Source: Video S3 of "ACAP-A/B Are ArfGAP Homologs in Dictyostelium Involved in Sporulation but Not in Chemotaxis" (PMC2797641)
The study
The authors identify two ArfGAP proteins, ACAP-A and ACAP-B, in the social amoeba Dictyostelium discoideum, test their biochemical activity, and disrupt their genes to ask what they do in growth, development, the actin cytoskeleton and cell movement.

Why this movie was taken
It is part of a micropipette assay. The cells are acap-A-/B (1-290) double mutants in the AX2 background: acap-A is disrupted, and only the BAR domain part (residues 1-290) of ACAP-B is kept. They were starved and pulsed with cAMP every 6 min for 5-6 h, then plated in a glass-bottomed chamber. A glass needle filled with 1 µM cAMP, entering from the right with its tip near the centre, is the point source. Single panel, greyscale transmitted light, no fluorescent marker. The caption gives one frame per 20 s, played at 15 frames/s (300x real time); the methods say every 10 s. No clock or scale bar is printed. Video S1 shows AX2 wild type; Videos S2 and S4 have the same caption as this one.

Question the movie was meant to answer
How do cells lacking ACAP-A and most of ACAP-B behave, individually and as a population, when exposed to a point source of cAMP?

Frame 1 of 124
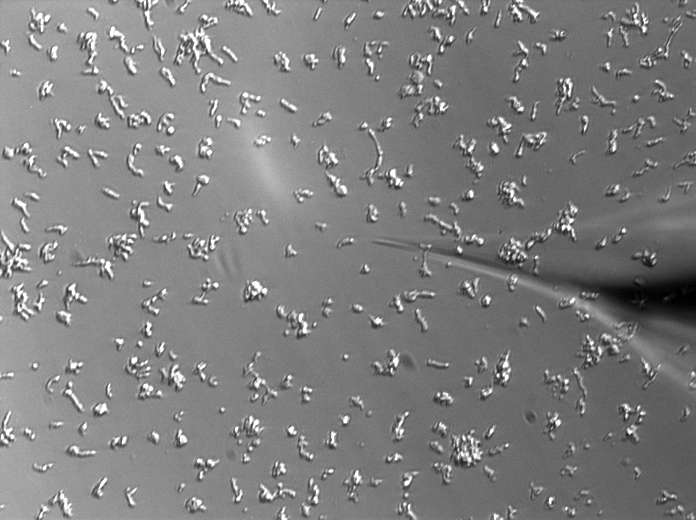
These are starved Dictyostelium amoebae, switched by cAMP pulses from solitary feeding to the aggregation programme. In wild-type cells, cAMP binds the receptor cAR1, and G proteins pass the signal to Ras, PI3K and other pathways that drive actin assembly at the up-gradient front while myosin II contracts the rear. Stimulated cells also make and secrete cAMP, so neighbours relay the signal and line up head to tail in streams. ArfGAPs make Arf GTPases hydrolyse GTP, linking membrane traffic to cortical actin; these mutants lack ACAP-A and keep only the membrane-binding BAR part of ACAP-B. The needle tests whether such cells can still polarise, steer and stream.

The population already looks developed but has not organised around the source. Many amoebae are elongated, as expected of polarised, aggregation-competent cells, while others are rounded. Many adhere in short chains and compact clumps, probably through developmental adhesion proteins acquired during starvation in suspension. Their long axes point in many directions, few cells lie beside the tip, and no streams converge on it. This is therefore a useful starting point, although a single frame cannot show whether the cells are moving or have begun to sense the gradient.

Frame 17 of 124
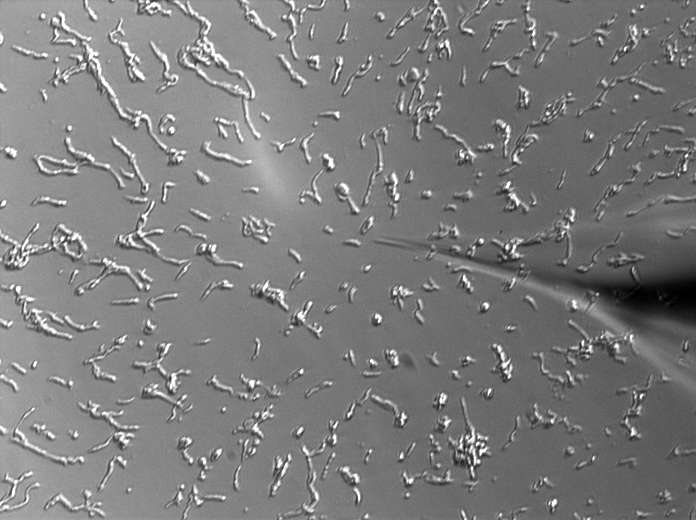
The mutants are polarising and beginning to collect into streams. Over about 5 min by the caption's interval (half that by the methods'), amoebae in loose clumps stretch out and join end to end. On the far side of the tip from the needle shaft, short chains lengthen and their leading ends advance toward the source. Cells on other sides also increasingly lie along lines toward it. Losing ACAP-A and most of ACAP-B therefore does not abolish polarity, steering or cell-cell contact.

Long chains form far from the tip, while many cells close to it stay short or rounded and few gather there. This suggests that cells are relaying cAMP to their neighbours as well as reading the needle's gradient, though diffusion from the needle and uneven cell density could contribute. Organisation is still incomplete: some chains loop back or branch, and a large clump persists below the needle. This is not a slow start. In Video S1, outlying wild-type cells have no common direction after the same number of frames, although the runs differ in cell density and needle placement.

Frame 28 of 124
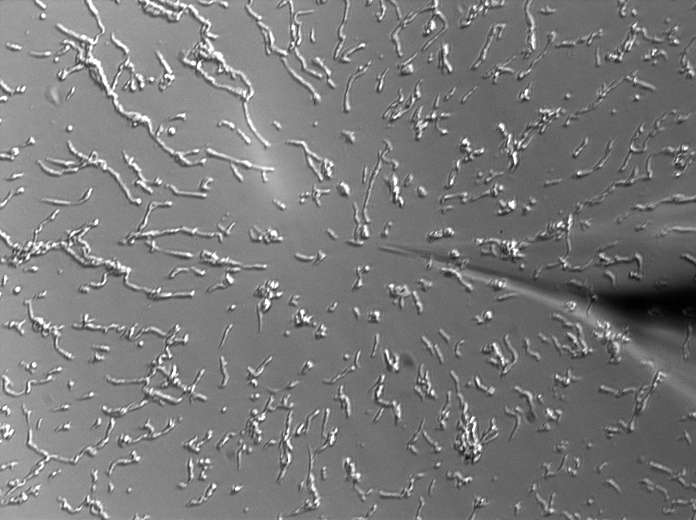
The mutant amoebae are now acting as a population aimed at the needle. On the side facing the tip, several streams have pushed their leading ends inward, and neighbouring chains run nearly parallel. Small looped chains there have opened out, although one of the two largest streams still carries a wide loop behind its front. Above the tip, the front of a chain has reached the source. Below it, many short cells and chains have turned to lie along lines toward it.

The large clump below the needle shows steering at its edge: cells project from it, mostly on the side facing the tip, while its core shifts only slightly. Probably the outer cells sense the gradient and build actin-rich fronts there, while adhesion or crowding slows the rest.

Relay alone could gather cells around arbitrary centres, so this convergence suggests the needle sets the direction while relay and adhesion probably build the streams. The response is uneven: branched chains and compact clumps persist, and few cells have gathered at the tip.

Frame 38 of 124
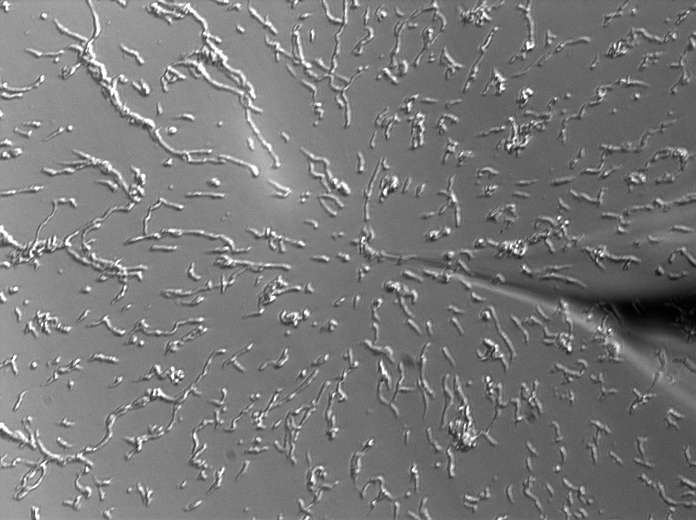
The mutants are still climbing the gradient, and the population is both building streams and breaking them. Well below and to the far side of the tip, a branched network has drawn out into one long stream leading toward the source. Beside the needle shaft, a bent chain straightens, swings to point along the shaft and advances toward the tip, clear evidence of steering by attached cells.

Closer in, front cells seem to outrun their followers: a small group lies ahead of one main stream's end, and the leading part of a chain level with the tip has broken up into shorter files. Probably the needle's steep gradient drives the front cells, while adhesion and locally relayed cAMP hold the rear together. Such parting is not peculiar to the mutant, since a wild-type stream in Video S1 also separates behind its leaders.

The chain above the tip now bends onto it, yet few cells accumulate. The large lower clump keeps its core, which creeps toward the tip as elongated cells extend from it, and clumps on the shaft side persist, so the response remains uneven.

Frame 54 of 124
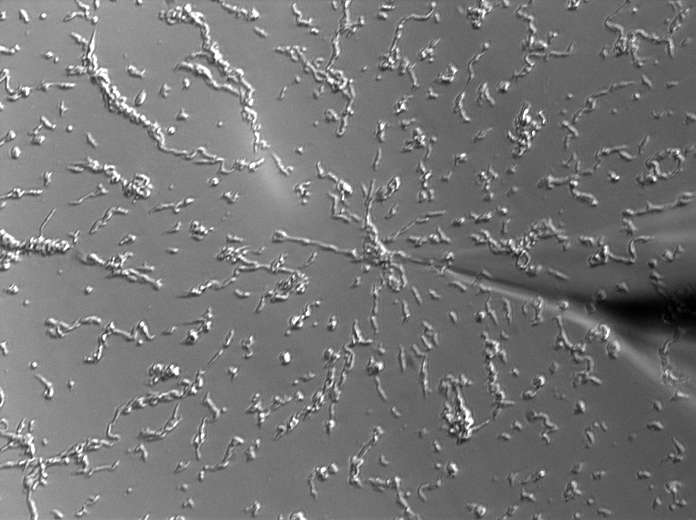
The needle has become a working aggregation centre. Over about 5 min by the caption's interval, mutant amoebae build a compact cluster at the tip: the chain from above thickens as cells pack at its base, and a file from the far side of the shaft runs into it, followed by shorter files above and below. These cells can therefore follow the gradient to its source and stay there. Adhesion probably holds them, and their own secreted cAMP may now reinforce the needle's.

Farther out, order is loosening. The two large streams facing the tip thicken and look knotted, but their fronts barely advance. The network behind the far-side file breaks, leaving a dense knot and detached chains, and the long lower stream also loses its leading part. Many outlying cells are now shorter or rounder. Perhaps local cAMP signals compete with the needle, or a relayed pulse made cells briefly round up; weak adhesion is another possibility. None can yet be assigned to the ACAP defects.

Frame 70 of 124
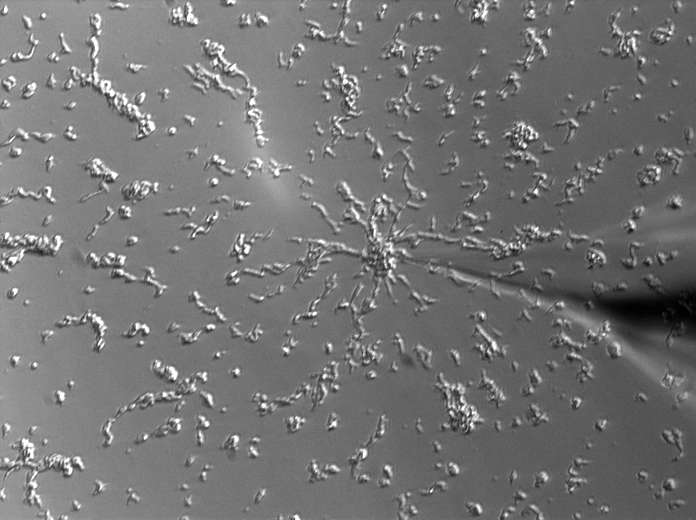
The cluster at the needle is now a true aggregation centre, fed from nearly every side. Elongated mutant amoebae radiate from it like spokes, and the clump beside the shaft has drawn out into a stream that runs into the tip. The far-side file shortens as its cells move in, while the chain above packs into a thick lobe. Steering and end-to-end attachment therefore still work close to the source, where the gradient is probably steepest.

Farther out, the aggregation stalls. Outlying cells stay mostly short or round, less of their length points at the needle, and their net approach falls to roughly a tenth of its early rate. This weakens the idea of one brief rounding pulse, though repeated pulses remain possible. The outer of the two large streams breaks at its thin front, leaving a blunt, thick end that hardly advances, and the other shortens as its rear closes up and its front separates. A clump above the shaft tightens into a ball. Adhesion and locally secreted cAMP probably hold these groups together against a weaker needle signal.

Over the same frames, outlying wild-type cells in Video S1 hold or improve their orientation, but so do cells of this same genotype in Videos S2 and S4. The stall therefore probably belongs to this preparation or its needle, not to loss of the ACAPs.

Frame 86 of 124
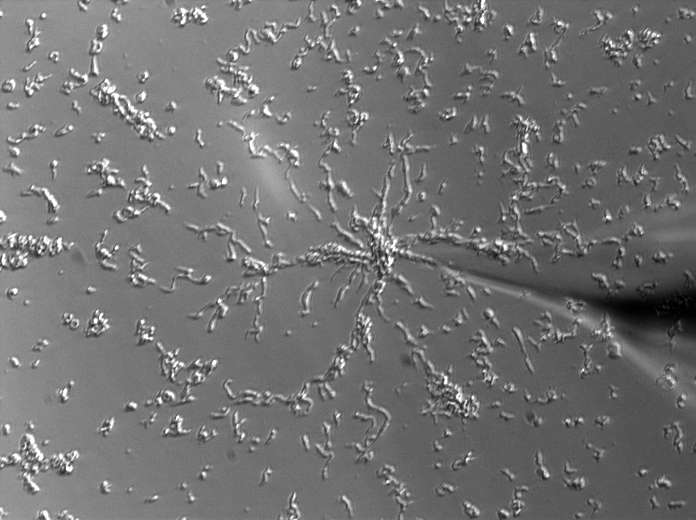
The aggregation centre is now recruiting neighbours at middle distance through its own streams, while the farthest mutant cells have lost their common direction. Over about 5 min by the caption's interval, cells between the centre and the periphery resume clear inward movement and the spokes become branched. The ball above the shaft opens into a file that runs down into the side of the shaft-side stream instead of straight to the tip, and cells on the far side likewise converge on the outer end of their stream. Such detours are best explained by cells following cAMP relayed by streaming neighbours, with contact and adhesion probably helping, so relay seems to work without ACAP-A and most of ACAP-B.

Below, chains link into a long curved stream. The large clump sends a file toward the centre while its dense core creeps after it. The inner of the two large streams loosens into elongated cells heading inward.

Farther out, cells move more actively again but lie at nearly random angles to the needle, and the outer stream and most distant clumps hardly advance. They can crawl, so what they lack is probably a directional signal strong enough to override local ones.

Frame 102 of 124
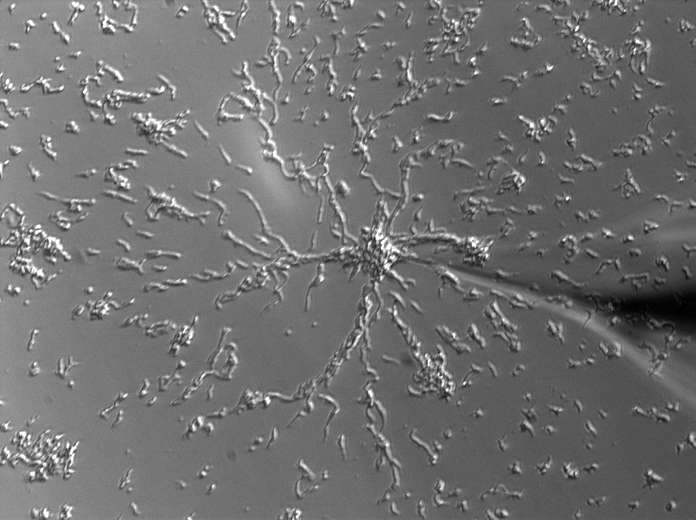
The mutant amoebae have extended their aggregation territory outward. Cells nearer the centre regain their orientation first, then those farther out; on the far side of the tip, many outlying cells that were short or rounded now elongate and point inward, and their inward movement more than doubles. The outer stream's remnant and the most distant clumps there loosen. The most remote cells and many on the shaft side still show little common direction. This outward order fits cAMP relayed from the growing centre, though the needle's slowly spreading cAMP could contribute. It takes minutes, so it probably reflects repeated waves or a strengthening centre more than one passing wave; in other work, relayed waves recur about every 6 min (PMC10865387).

Above the tip, separate chains join into long, branched streams. One file first ran toward the centre's upper lobe, then its front bent sideways into the neighbouring stream. Below, chains link into another long stream. Such merging fits cells following neighbours' cAMP and adhering to them.

The mutants do not keep every link: the detour from the ball into the shaft-side stream breaks, its cells gather in small clumps, and the stream closes into a blunt knot. Perhaps local attraction and adhesion win there. The lower clump keeps a dense core, but that core is moving inward.

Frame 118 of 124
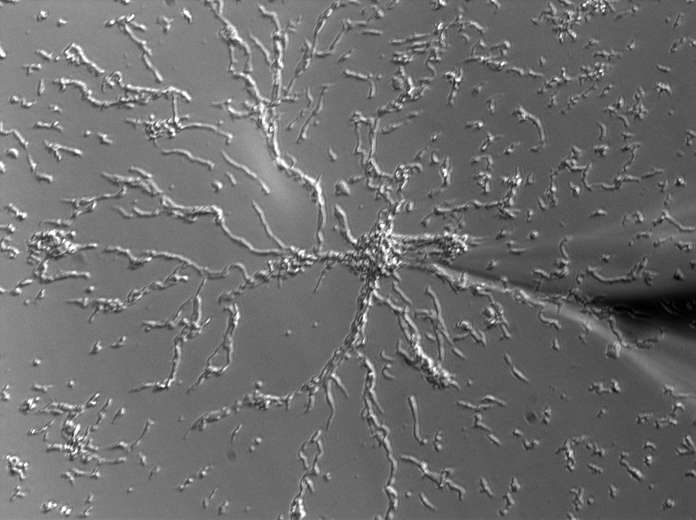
The mutant amoebae now behave as one branching aggregation territory, with small streams feeding larger ones. The orientation that returned nearer the centre has now spread to the most remote cells. On the far side of the tip, scattered cells and chains have joined end to end into long, forked streams, and the most distant clump there rounds up while sending a file inward. Above, several branches merge into a thicker trunk. That trunk leaves its earlier direct chain to the tip, which persists as a detached remnant, and enters the far-side stream instead. This again favours relayed cAMP, with cells following neighbours and denser streams probably emitting stronger signals.

The large lower clump is now joined to the centre as a tapered stream, thin in front and still densely packed behind. Its mass has advanced close to half of its original distance to the tip, so the clump was slowed, not held. Probably outward pull and polarisation gradually overcame crowding and adhesion.

Order remains uneven. On the shaft side above the needle, cells form winding or knotted chains, one stopping short of the centre, and the blunt knot persists. Lower density or competing local signals could explain this. Wild-type cells in Video S1 also stay short and scattered in one outlying sector, so this unevenness is no sign of an ACAP defect.

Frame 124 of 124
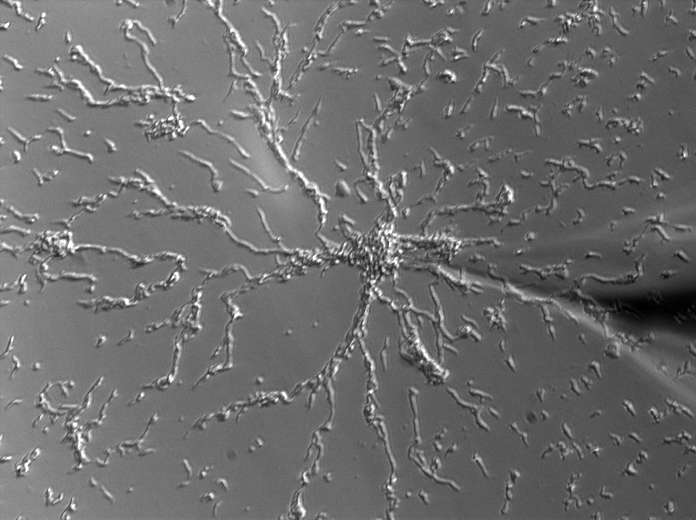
The mutant amoebae are still recruiting into the aggregate, over only about 2 min by the caption's interval. The centre stays compact, and the remnant of the direct chain above it shortens into its upper lobe. On the shaft side, elongated cells join the outer end of the blunt knot as a thin tail, so the knot was not a dead end. Nearby short chains stretch inward, and two chains below link end to end.

Links still fail. On the far side, the stream parts as its inner portion moves on, while the distant clump's file connects to the portion left behind, which also meets a neighbouring chain in a hairpin. Probably the leaders outran adhesion, and local cAMP drew the lagging cells together.

Overall, cells lacking ACAP-A and most of ACAP-B can polarise, steer, adhere and stream, and the detours favour working cAMP relay. They reach the same end point as wild-type cells in Video S1: a packed centre fed by branching streams. Subtler changes in speed, turning, actin or stream stability would need single-cell tracking over several runs of each strain.

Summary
Starved Dictyostelium amoebae read cAMP through surface receptors, polarise toward it and, in wild type, secrete more cAMP that draws neighbours into head-to-tail streams. Times use the caption's 20 s interval; halve them for the methods' interval. At 0 min the mutants lay as scattered elongated or rounded cells, short chains and clumps, with no common direction. By 9 min (frame 28) they had elongated and linked into chains, many aimed at the needle. From about 12 to 23 min (frames 38-70), cells packed at the tip into a compact centre with radiating files, while outlying cells shortened, lost direction and almost stopped approaching, and outer streams broke or contracted. By about 28 min (frame 86), middle-distance cells were being recruited through side branches while the farthest cells lay at nearly random angles. By 34-41 min (frames 102-124), orientation had returned from the inside outward and branched streams fed the centre. The large lower clump crept inward throughout and became the dense rear of a tapered stream. Adhesion and relayed cAMP probably built this network, although some links still failed.

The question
Individually, mutant cells elongate, turn toward the source and stay there. As a population, they form chains, a centre at the needle and a branching stream network. Frames 28, 70, 102 and 124 show this clearly, so chemotaxis and streaming do not require ACAP-A plus full-length ACAP-B. Wild-type cells in Video S1 and the same mutant genotype in Videos S2 and S4 also converge and stream. Wild-type cells packed the tip sooner than these mutants, but they were slower to orient far from it, and the three mutant runs differ widely among themselves; density and needle placement differ too. Detouring cells and merging streams suggest that relay works, but cAMP was not imaged. The movie answers only partly: single-cell speed, persistence and actin organisation were not compared, and with one wild-type run small defects could be missed. The retained BAR fragment could also have its own effect.

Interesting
1. Outlying cells aligned with the needle by frame 28 (mean alignment about 0.3, where 0 is random and 1 perfect), lost it by frame 86 (about 0.06) and regained it by frame 118 (about 0.4). Wild type in Video S1 and the same genotype in Videos S2 and S4 show no such collapse, so it probably belongs to this run. A changing needle signal, receptor adaptation or competing local signals could explain it. I am confident of the sequence, not the cause. Test with a cAMP FRET reporter, a constant-source control and relay-deficient cells.

2. Early streams fragmented, then later streams fed the needle's centre, sometimes by detours, and orientation recovered nearer the centre before it did farther out. The growing aggregate may have become a stronger cAMP source that overrode local signals; slow diffusion from the needle is the main alternative. Moderately sure. Test by withdrawing the needle once the centre forms, or adding phosphodiesterase.

3. The large lower clump sent out cells by frame 28 yet stayed densely packed, its mass covering a little under half the distance to the tip by frame 124. Adhesion or crowding may slow cells within it. I am sure it moved slowly as a group but only guessing the cause. Test by dissociating clumps beforehand, reducing adhesion and imaging F-actin in edge and core cells, in both wild type and mutant.

